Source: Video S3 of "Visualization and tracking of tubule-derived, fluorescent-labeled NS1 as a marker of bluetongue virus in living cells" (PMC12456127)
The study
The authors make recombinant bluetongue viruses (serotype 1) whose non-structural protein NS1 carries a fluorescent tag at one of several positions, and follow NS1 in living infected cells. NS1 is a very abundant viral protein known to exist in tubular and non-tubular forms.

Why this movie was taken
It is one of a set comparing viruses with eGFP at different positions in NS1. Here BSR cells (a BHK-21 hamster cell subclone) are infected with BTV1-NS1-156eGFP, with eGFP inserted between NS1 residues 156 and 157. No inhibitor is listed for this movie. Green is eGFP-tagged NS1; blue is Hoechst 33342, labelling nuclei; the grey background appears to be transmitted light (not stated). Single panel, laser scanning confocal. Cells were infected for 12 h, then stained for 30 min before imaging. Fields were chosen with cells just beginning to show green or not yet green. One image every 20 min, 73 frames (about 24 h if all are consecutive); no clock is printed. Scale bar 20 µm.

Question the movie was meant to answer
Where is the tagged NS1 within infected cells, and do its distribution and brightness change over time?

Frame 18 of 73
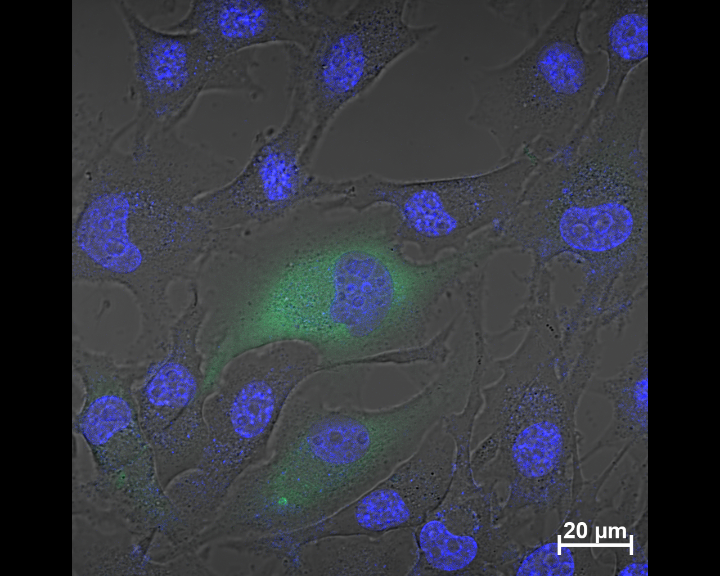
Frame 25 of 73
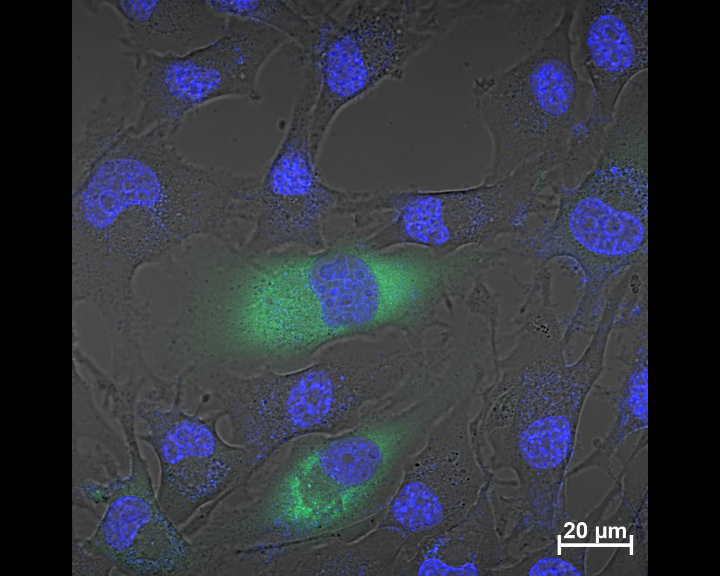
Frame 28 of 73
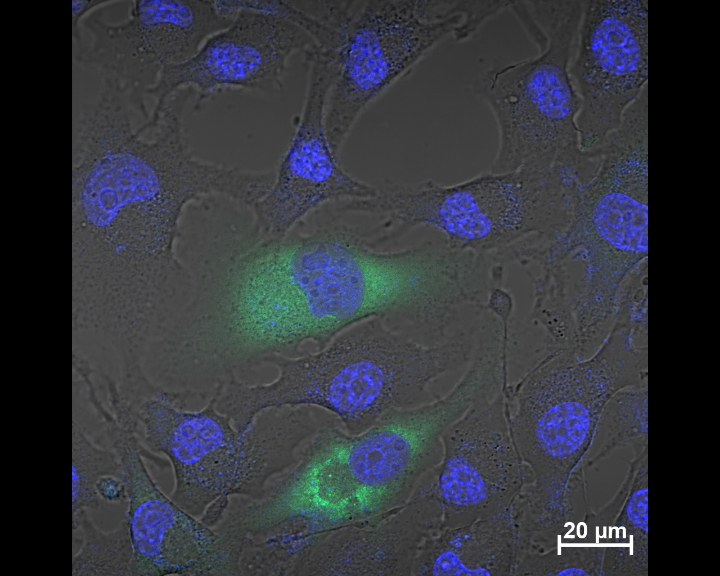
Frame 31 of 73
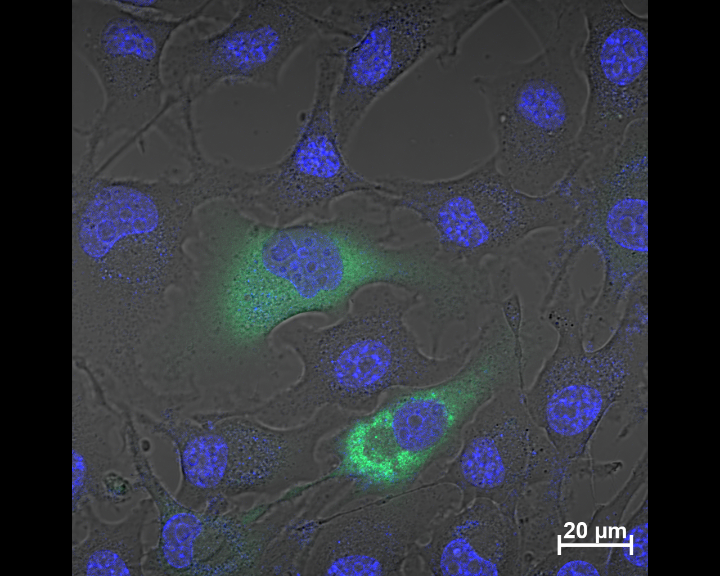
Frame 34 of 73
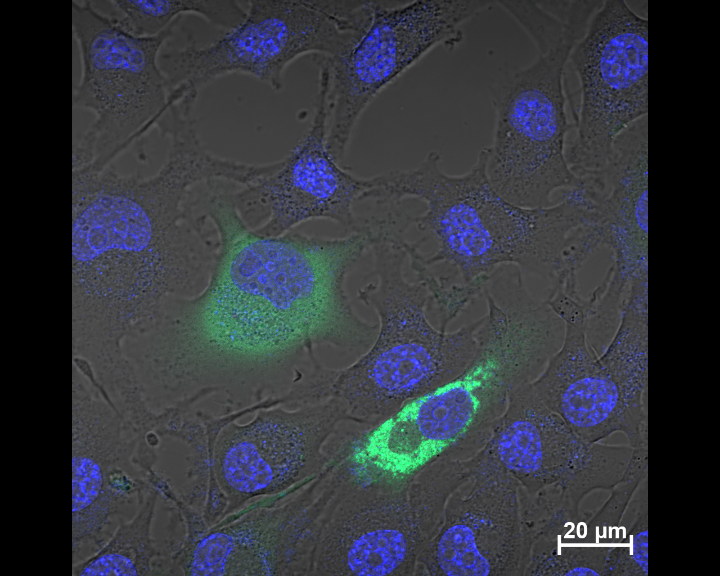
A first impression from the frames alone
NS1 assembly is not set by its concentration alone. Seen: the second cell starts coarse assembly while dimmer than the leading cell, whose NS1 stays smooth for the whole movie; a bright late cell is smooth too. While the second cell's network grows, diffuse NS1 in its front process weakens (frames 31-37), as if assemblies draw on the pool. Established: NS1 has tubular and non-tubular forms. Inference: a simple shared threshold concentration does not fit. Rare nucleation, a host or viral cofactor, rate of synthesis, redox state, infection stage, or an NS1 sequence variant could set the switch. Tag removal is a weaker explanation because free eGFP should enter the nucleus, while the leader's nucleus largely excludes signal.

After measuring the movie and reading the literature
One dimmer cell clumps while brighter cells don't
In one movie of cells infected with a bluetongue virus whose tagged NS1 protein is said not to clump, 1 of 5 measurable green cells built a bright NS1 network while a neighbour with more visible NS1 stayed smooth for almost a day; why that one cell switched was not tested.

NS1 of bluetongue virus exists free or as tubules. Here eGFP sits at residue 156, and the authors report diffuse NS1, no tubules, and signal that increases 'without aggregation', citing this movie. In the movie, 1 of 5 measurable green cells is an exception.

What could not be tested comes first. There is no thickness correction, mobility measurement, electron microscopy or sequence for these cells, so the cause is open. The first reader's draining of the diffuse pool was tested and not confirmed: the distal front process is flat in frames 29-37, while a nearer band falls but is confounded by movement and narrowing.

What is seen: the second cell is smooth for 17 frames. At frame 18 one bright spot appears, and within about two hours a coarse network surrounds a clear zone beside the nucleus. At onset the leading cell is brighter, by 1.3-2 fold depending on mask and measure, and later brighter still, yet its tight-mask texture stays at 0.08-0.12 for 70 frames. Three later cells at or above the onset level are smooth, but briefly observed; one merely matches it. The same texture measure detects clumps in tubule-forming viruses. Against a clean picture, two small dim objects read as textured, and two wide-mask leader values are high. A single threshold of visible NS1 fits poorly, but one pair of long-followed cells cannot exclude it once thickness is considered.

Total signal in the clumping cell rises about eight-fold from frame 17 to 34, with saturation. Focus or shape contributes, since the leader also changes; relative to the leader the rise is about five-fold. Assembly and surge begin together, so which leads is unknown.

I favour an NS1 variant or mixed infection, at about 40%. The paper's gels show the insert being lost at later passages, and NS1 raises viral translation. Green would then not report total NS1, and the concentration argument would weaken. Passage and genotype are not given. Aggresome-type or host-state aggregation and rare nucleation are live rivals. Overlapping levels between assembled and unassembled cells mark nucleation limits in BCL10, but that work had far more cells.

Fig. 5c shows the clumped cell at 6 and 9 h without comment. What is left as new is modest: a measured exception, in one cell, to the statement that this virus's NS1 does not aggregate.

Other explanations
(1) Rare or synthesis-rate-driven nucleation of 156eGFP NS1 itself, about 20%. For: one punctum precedes the network, and levels of smooth and clumped cells overlap. Against: 1 cell; newcomers were watched too briefly to say they would not clump; TEM of this virus reported no tubules.
(2) Misfolding or aggresome-type aggregation, infection stage or other host state, about 22%. For: juxtanuclear pattern, later rounding and blebbing. Against: network starts about 10 h before rounding (frame 18 v about 47-50). No marker was imaged.
(3) A common threshold hidden by optics or thickness, about 10%. For: single plane, 8-bit display, median gap falls to 1.3-fold with wide masks at frame 18. Against: p95 still differs about 1.8-2 fold, and the leader stays smooth at higher levels later.
(4) Leader contains a different visible species, such as cleaved or nuclear-permeable eGFP, about 5%. For: its nuclear signal is a larger fraction than in the second cell (frame 27: 18 of 41 v 5 of 37). Against: nucleus is still darker than cytoplasm; out-of-focus light and masks make the ratio unreliable; the paper's blot shows about 91 kDa NS1.
(5) Leader already full of unresolved tubules, about 3%. Not resolvable here; the paper's TEM reports none.
Focus change contributes to brightness but cannot by itself make one cell granular beside a smooth one.

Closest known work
Nearest: PMC12456127 (source, opened): same movie and virus; pictures the clumped cell but says there is no aggregation. Left as new: the per-cell measurement and the exception, 1 of 5 cells.
PMC9342958 (opened): BCL10 is monomeric or polymerised at overlapping levels because of a nucleation barrier. Same logic; different protein and far stronger evidence.
PMC13228454 (opened at passages, preprint): translation initiation rate drives nucleation irrespective of concentration in other proteins; no orbivirus NS1.
PMC3479040 (opened at passages): NS1 upregulates bluetongue virus protein synthesis; no single-cell assembly.
PMC13012725 and PMC10374626 (not opened, search openings only): supersaturated adaptors; cell state and herpesvirus heterogeneity.
Searches 25, 26, 36, 37, 38 returned no single-cell study of NS1 assembly onset besides the source; coverage is limited to open papers.

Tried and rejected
Pool depletion along the front process: not robust; distal band flat, nearer band falls but is confounded. Splice or brightness jump: no sign in sampled frames. Nuclear ratios as a test for cleaved eGFP: masks merged with cytoplasm in bright cells, so inconclusive; the rough a check values lean against a simple dismissal. Absolute brightness between movies: not compared, display settings unknown. Leader values in frames 71-72 and clumped-cell nuclear values after about frame 36 are not used.

